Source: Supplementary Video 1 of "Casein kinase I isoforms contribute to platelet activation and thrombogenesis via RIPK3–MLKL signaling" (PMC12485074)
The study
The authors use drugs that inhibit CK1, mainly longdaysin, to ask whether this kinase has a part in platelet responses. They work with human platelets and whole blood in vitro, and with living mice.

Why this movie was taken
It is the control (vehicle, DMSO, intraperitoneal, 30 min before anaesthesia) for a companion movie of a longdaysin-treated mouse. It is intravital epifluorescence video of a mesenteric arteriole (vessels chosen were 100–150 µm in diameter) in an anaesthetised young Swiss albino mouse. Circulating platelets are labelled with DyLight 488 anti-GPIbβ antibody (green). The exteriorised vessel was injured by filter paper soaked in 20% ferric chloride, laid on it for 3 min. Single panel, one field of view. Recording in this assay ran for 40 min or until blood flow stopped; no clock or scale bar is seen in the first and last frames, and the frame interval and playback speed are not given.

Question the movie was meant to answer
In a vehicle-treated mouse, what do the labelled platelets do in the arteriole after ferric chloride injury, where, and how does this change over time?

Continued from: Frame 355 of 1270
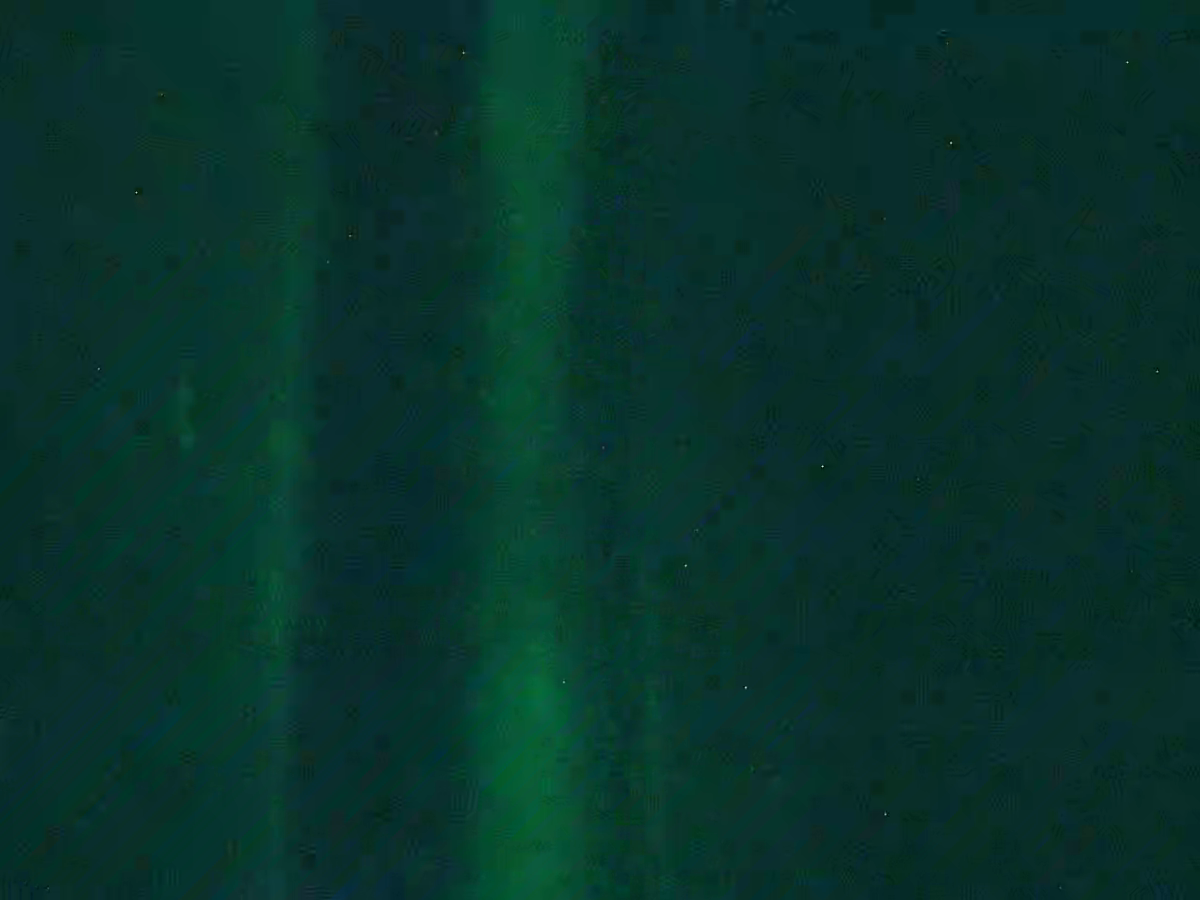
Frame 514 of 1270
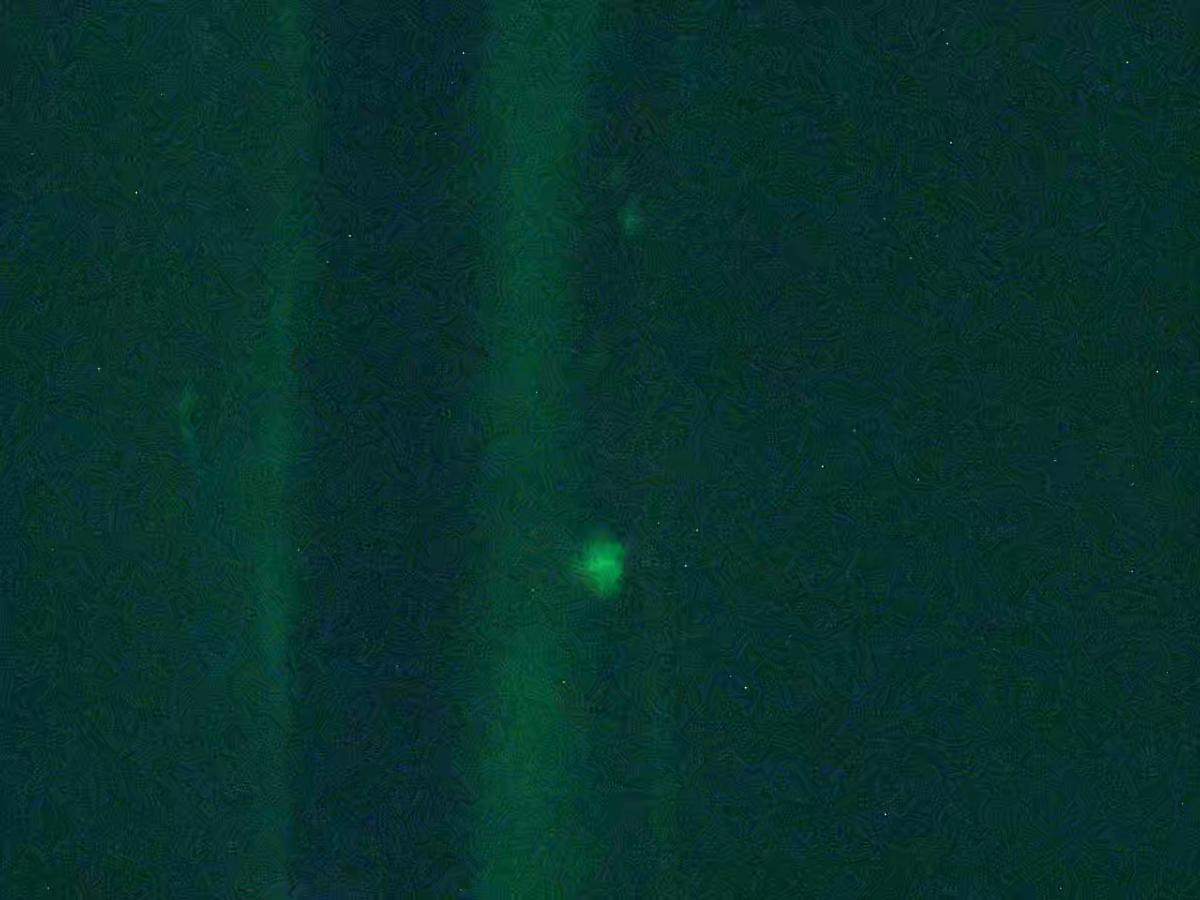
Platelets are now probably recruiting one another at a fixed site, the first convincing sign of thrombus growth in this vehicle-treated mouse. Midway through the interval a faint clump appears at the margin of the central strip, then brightens and enlarges in place over about forty frames while the strip and its surroundings hold steady or dim, so an exposure change cannot explain the gain. Platelets held through GPIb and collagen receptors could be releasing ADP and thromboxane, which activate integrin αIIbβ3 on passing cells and add them to the clump. Near the end its gain levels off. An aggregate moving into focus remains possible.

Late on, two smaller labelled patches appear farther along the same margin and each keeps its own place, so attachment has probably begun at more than one site, while another small patch is gone within a few frames. Two clumps also show briefly in the dark space before the main clump appears and do not stay.

The growing clump lies on the side of the strip away from the outer band, so my reading of the dark space between them as the lumen is now less certain. The wall cannot be placed exactly, and nothing shows occlusion.

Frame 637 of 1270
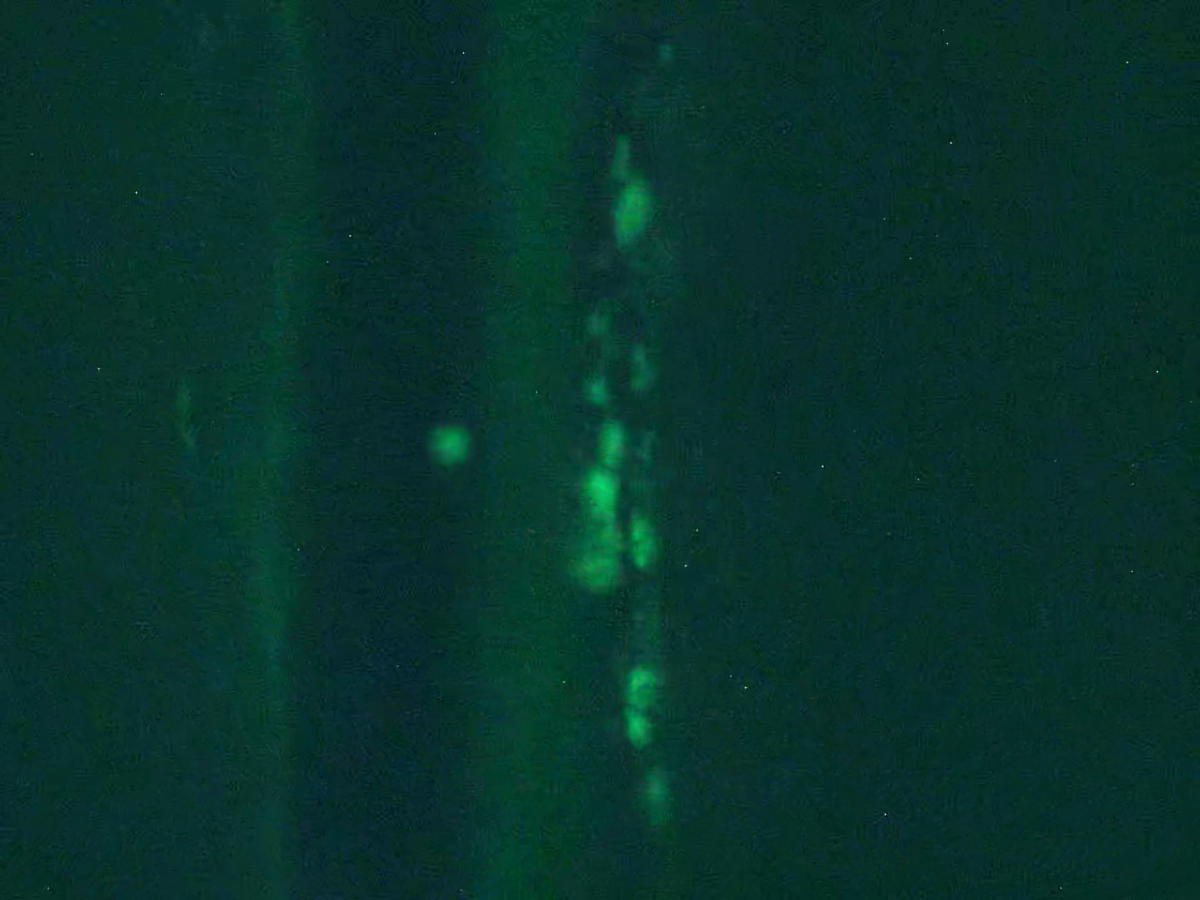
The platelets are now spreading thrombus formation along the vessel, with several attached aggregates growing at once. The first clump keeps its site but dims and loosens in outline, so it may be shedding or rearranging platelets, before new aggregates join it into a short chain. Farther along the same margin, one of the small patches enlarges in place into a dense, elongated clump. Because the strip itself does not brighten, local recruitment explains the gain, probably through ADP, thromboxane and thrombin acting on αIIbβ3.

The newer aggregates form two close, broken rows, most likely several separate damage sites rather than one spreading plug; flow may draw them out lengthwise. The rows could mark a wall edge or a narrow vessel.

Late on, another round aggregate brightens at a fixed place across the strip, in the dark space, which supports a vessel there too. The aggregates remain discontinuous, and no occlusion is visible.

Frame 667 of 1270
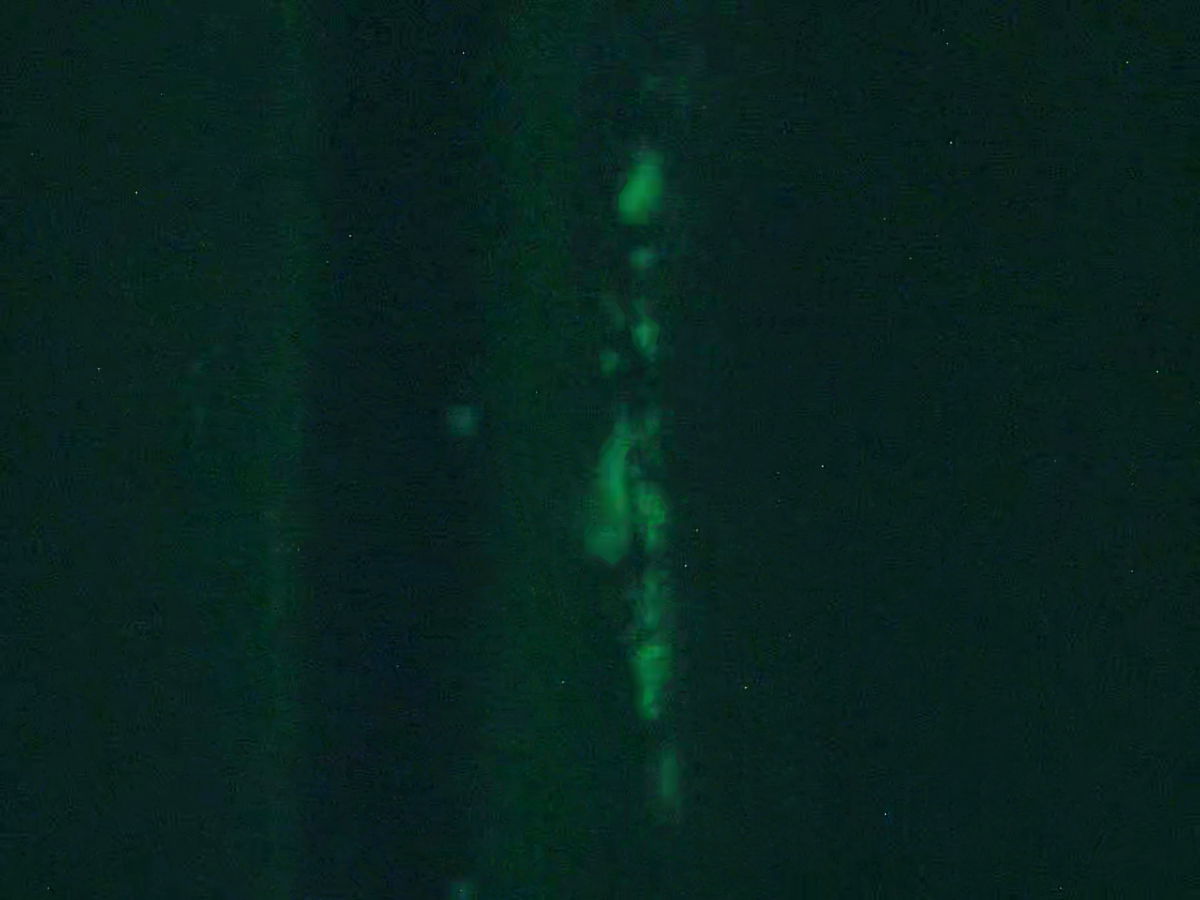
The platelets are holding their aggregates firmly in the vessel and are probably consolidating them. Partway through, the whole chain slides along the vessel axis, smears, overshoots the other way and returns with nearly the same spacing, the round aggregate across the strip moving with it. Clumps carried by flow would not keep this arrangement, so the tissue or stage moved while the platelets stayed attached.

At the far point of the slide a neighbouring stretch comes into view, flanked by a bright spot and a smaller patch outside the vessel that look like the pair seen at the start. Platelets have formed one compact aggregate there, with only faint patches between it and the main chain, so recruitment is under way over more of the vessel than the usual view shows, but sparsely.

On return, the largest row of clumps looks smoother and drawn into a tapered body, and the neighbouring row has filled in with more labelled patches despite a dimmer field. That fits platelet addition and αIIbβ3-driven packing, with flow probably shaping the tail, though focus also changed. The round aggregate has faded to about half its contrast; another near the field's edge has simply come into view. The rows remain separate, without demonstrable occlusion.

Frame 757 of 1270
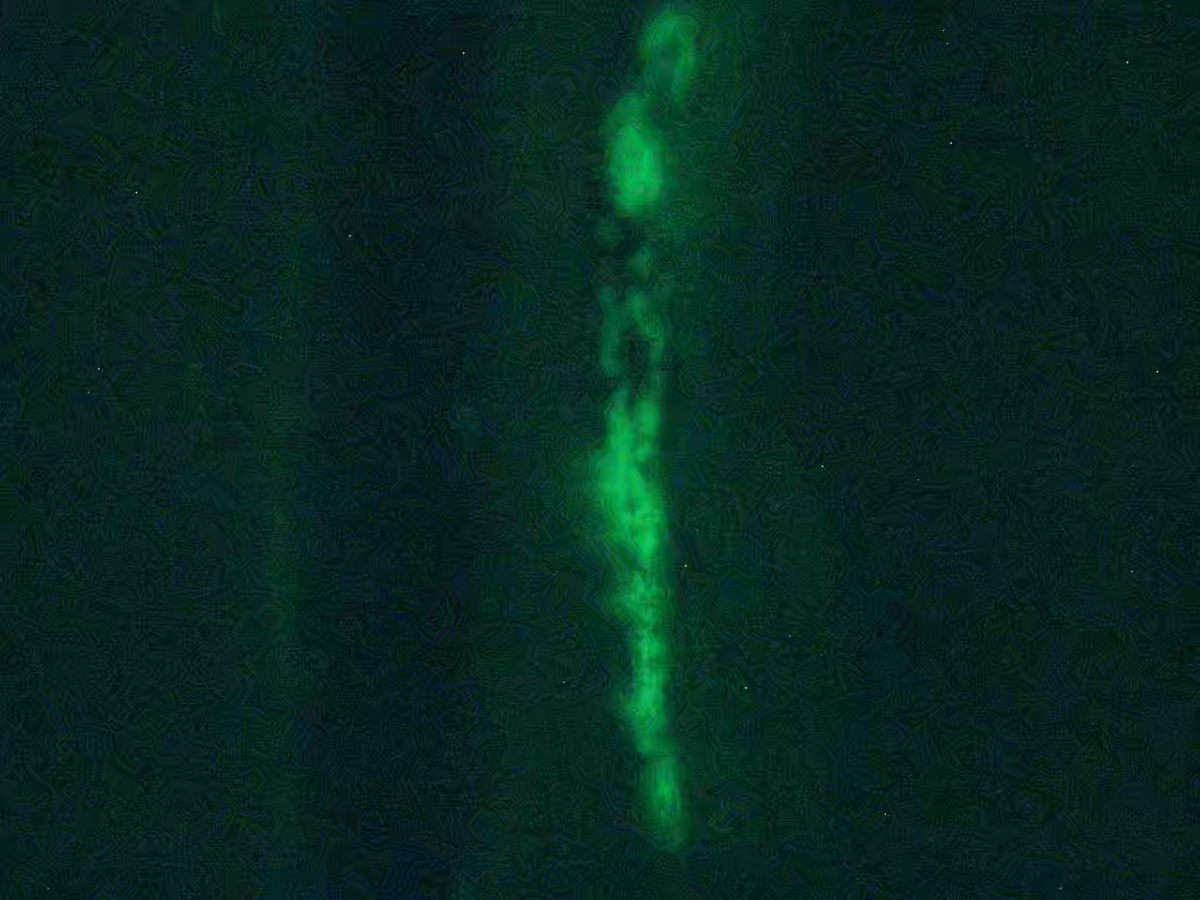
The platelets are now joining their separate aggregates into one long thrombus, so recruitment is clearly outpacing loss. The two neighbouring rows fill in and fuse into a ragged body that runs almost unbroken into its narrow tail, while the central strip gains little, so exposure cannot explain it. Closely spaced clumps probably share ADP, thromboxane and thrombin, activating αIIbβ3 on platelets caught between them. My earlier picture of separate sites now holds only for how the thrombus began.

The isolated clump beyond this body swells for most of the interval, then in the last few frames dims by about a sixth and lengthens while the body keeps its brightness. Its platelets may be spreading out, drawn along the vessel by flow, or partly shed. A looser, looped aggregate grows past it. Between them and the body, the bridging platelets first thicken, then thin to an open mesh, so this stretch remains unstable, probably through shedding or rearrangement. The round aggregate across the strip fades.

A diffuse glow spreads on the side away from the strip, possibly out-of-focus platelets within the same vessel, which would put lumen there. Scattered light from the brighter thrombus could also contribute. Occlusion cannot be shown.

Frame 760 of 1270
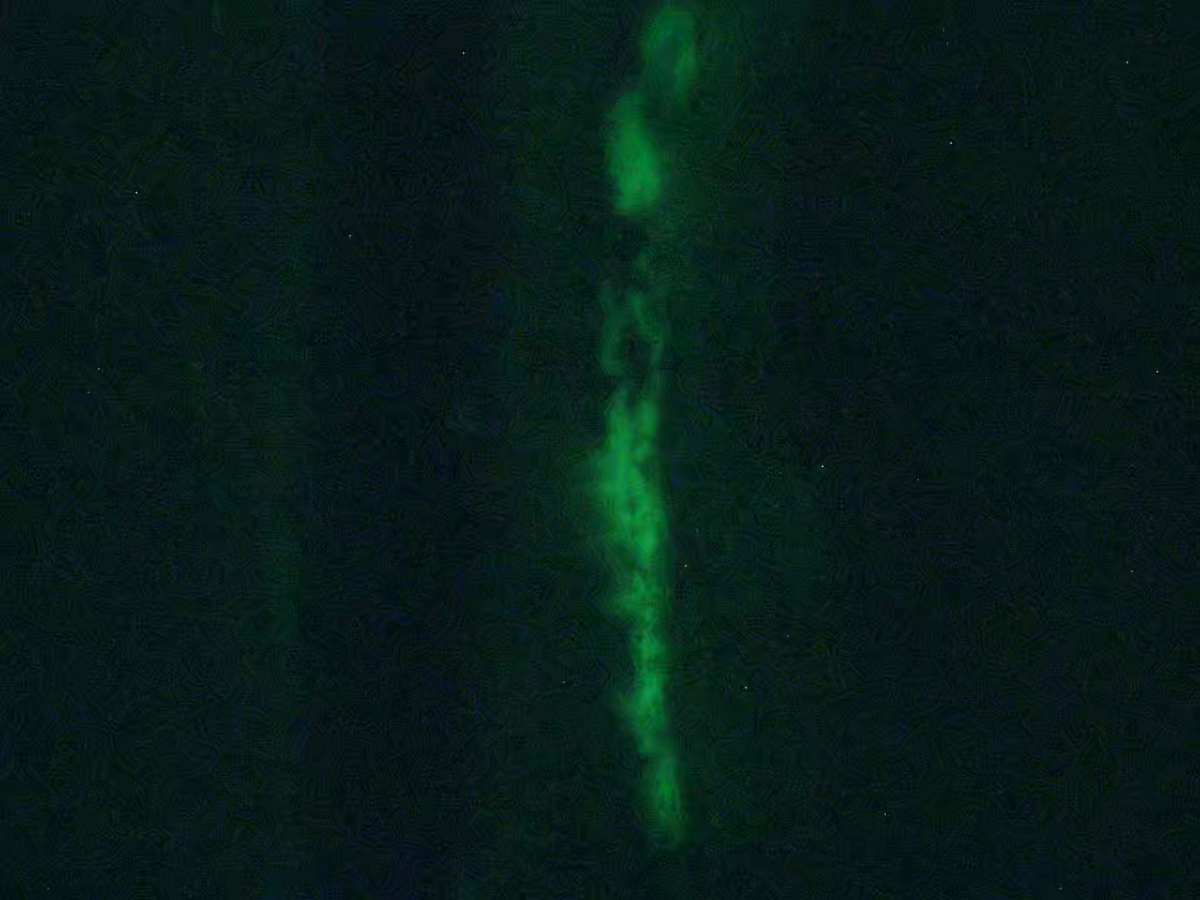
The platelets keep the same thrombus architecture over these three frames, with no convincing recruitment or shedding. The anti-GPIbβ signal drops together in the long body, its tail, the isolated clump, the looped aggregate and the surrounding tissue, while their outlines stay in place. Platelets leaving the thrombus would thin or break it at particular points, so a change in exposure or an image refresh explains the dimming better.

The open mesh between the body and the isolated clump keeps its two strands, so some platelets still hold together there, probably through αIIbβ3. The two small patches in the gap just beyond it fade more than their neighbours. They may be loosely held platelets being lost, but such weak signal would also sink into the background as the field dims, and no fragment is seen leaving. The diffuse glow dims too, which does not settle whether it is platelets in the lumen or scattered light.

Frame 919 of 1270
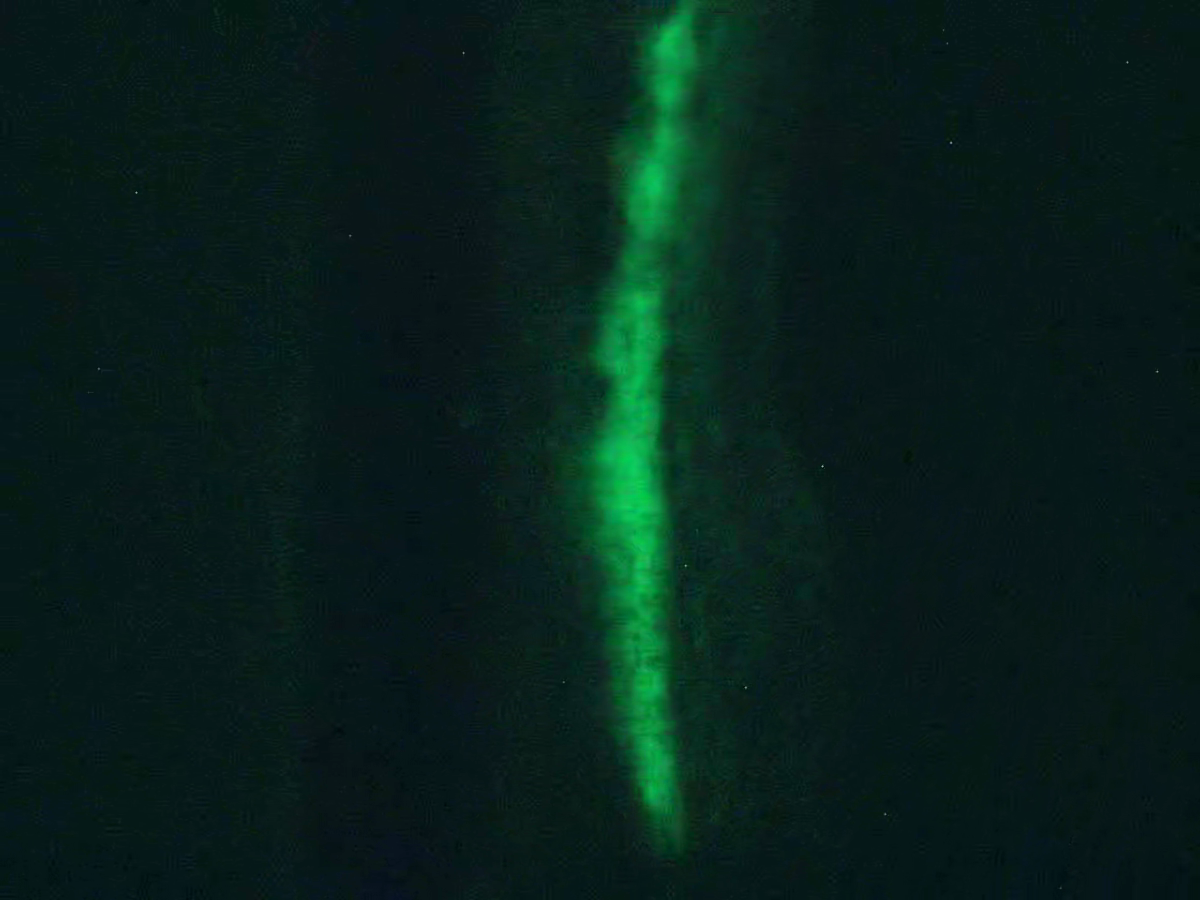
The platelets have now closed the gaps between their aggregates, making one continuous thrombus along the vessel, so recruitment still outpaces loss. The open mesh fills in gradually without breaking, its strands thickening until little of the hole remains. The isolated clump first becomes more compact, then brightens and joins the looped aggregate beyond it. The gap between clump and mesh, the last break, closes after that. My reading of the mesh as unstable now looks too strong: it held and probably gave new platelets αIIbβ3 bonds to build on.

The tail also thickens and its ragged edge smooths, fitting infilling and packing, probably helped by thrombin and fibrin, which is unlabelled here. Exposure may add some brightness, but the dark space stays dark, so it cannot account for the closed gaps.

The glow strengthens beside the former isolated clump, consistent with platelets out of focus or scattered light. Growth follows the vessel axis more than its width, suggesting a wall-attached thrombus, though occlusion cannot be judged.

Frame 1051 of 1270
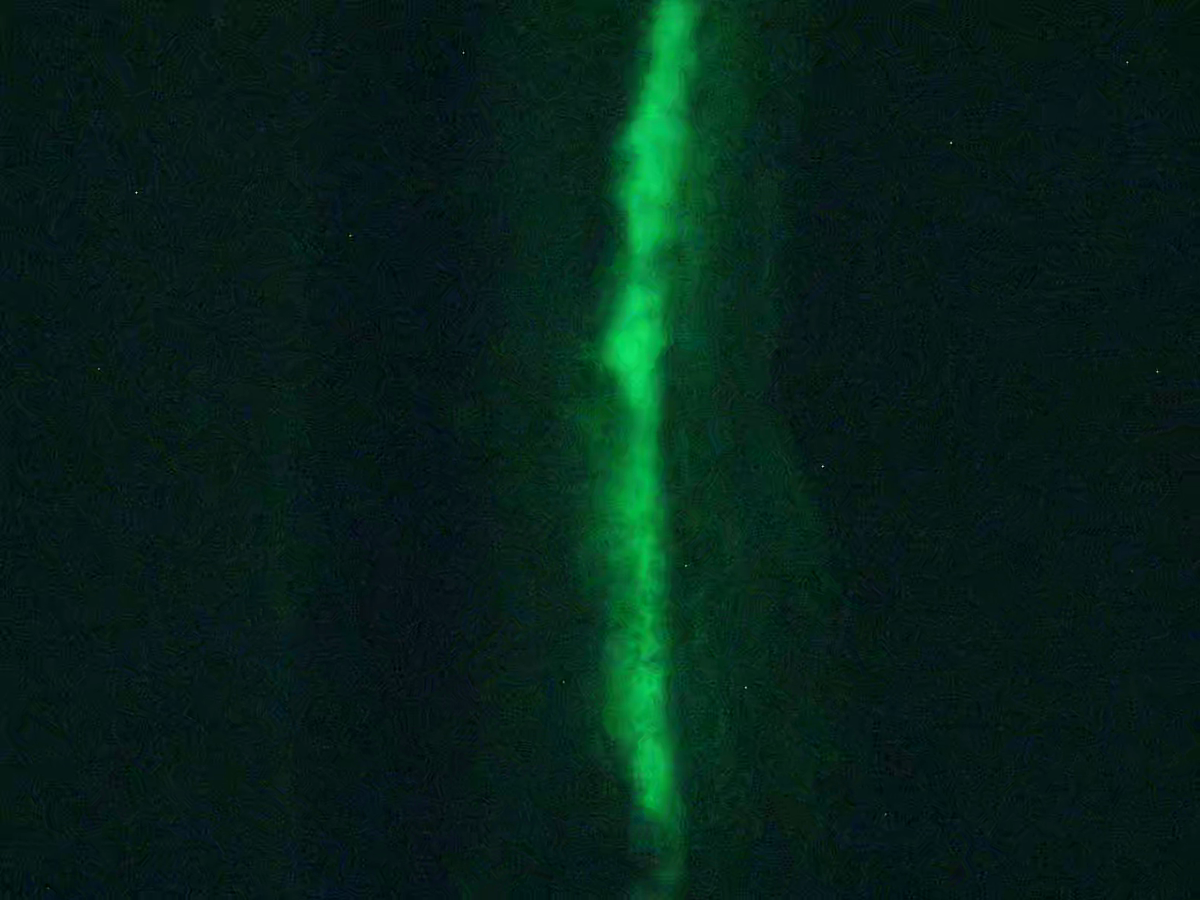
The platelets are now remodelling a thrombus that stays continuous, with local loss or compaction alongside continued gain, so recruitment no longer outpaces loss everywhere. Toward one end, platelets fill the weak join and build a thicker, smoother column. The neighbouring clump tightens into a dense knob, while the stretch just beyond it loses its broad fringe and narrows to a slender core. Opposite changes in adjacent segments argue against exposure alone. Platelets there may be shedding from a loosely bound outer layer or being drawn together by actomyosin pulling through αIIbβ3 and fibrin; no fragment is seen leaving, and a focus shift could contribute.

The tail broadens on one side, and faint labelled material now trails beyond its dense end, probably newly held platelets or flow-drawn strands.

The diffuse glow strengthens on both sides of the thrombus, with a faint curved outer limit. If that limit is the vessel wall, the thrombus lies within a wider lumen and does not fill it, but scattered light prevents a firm judgement about occlusion.

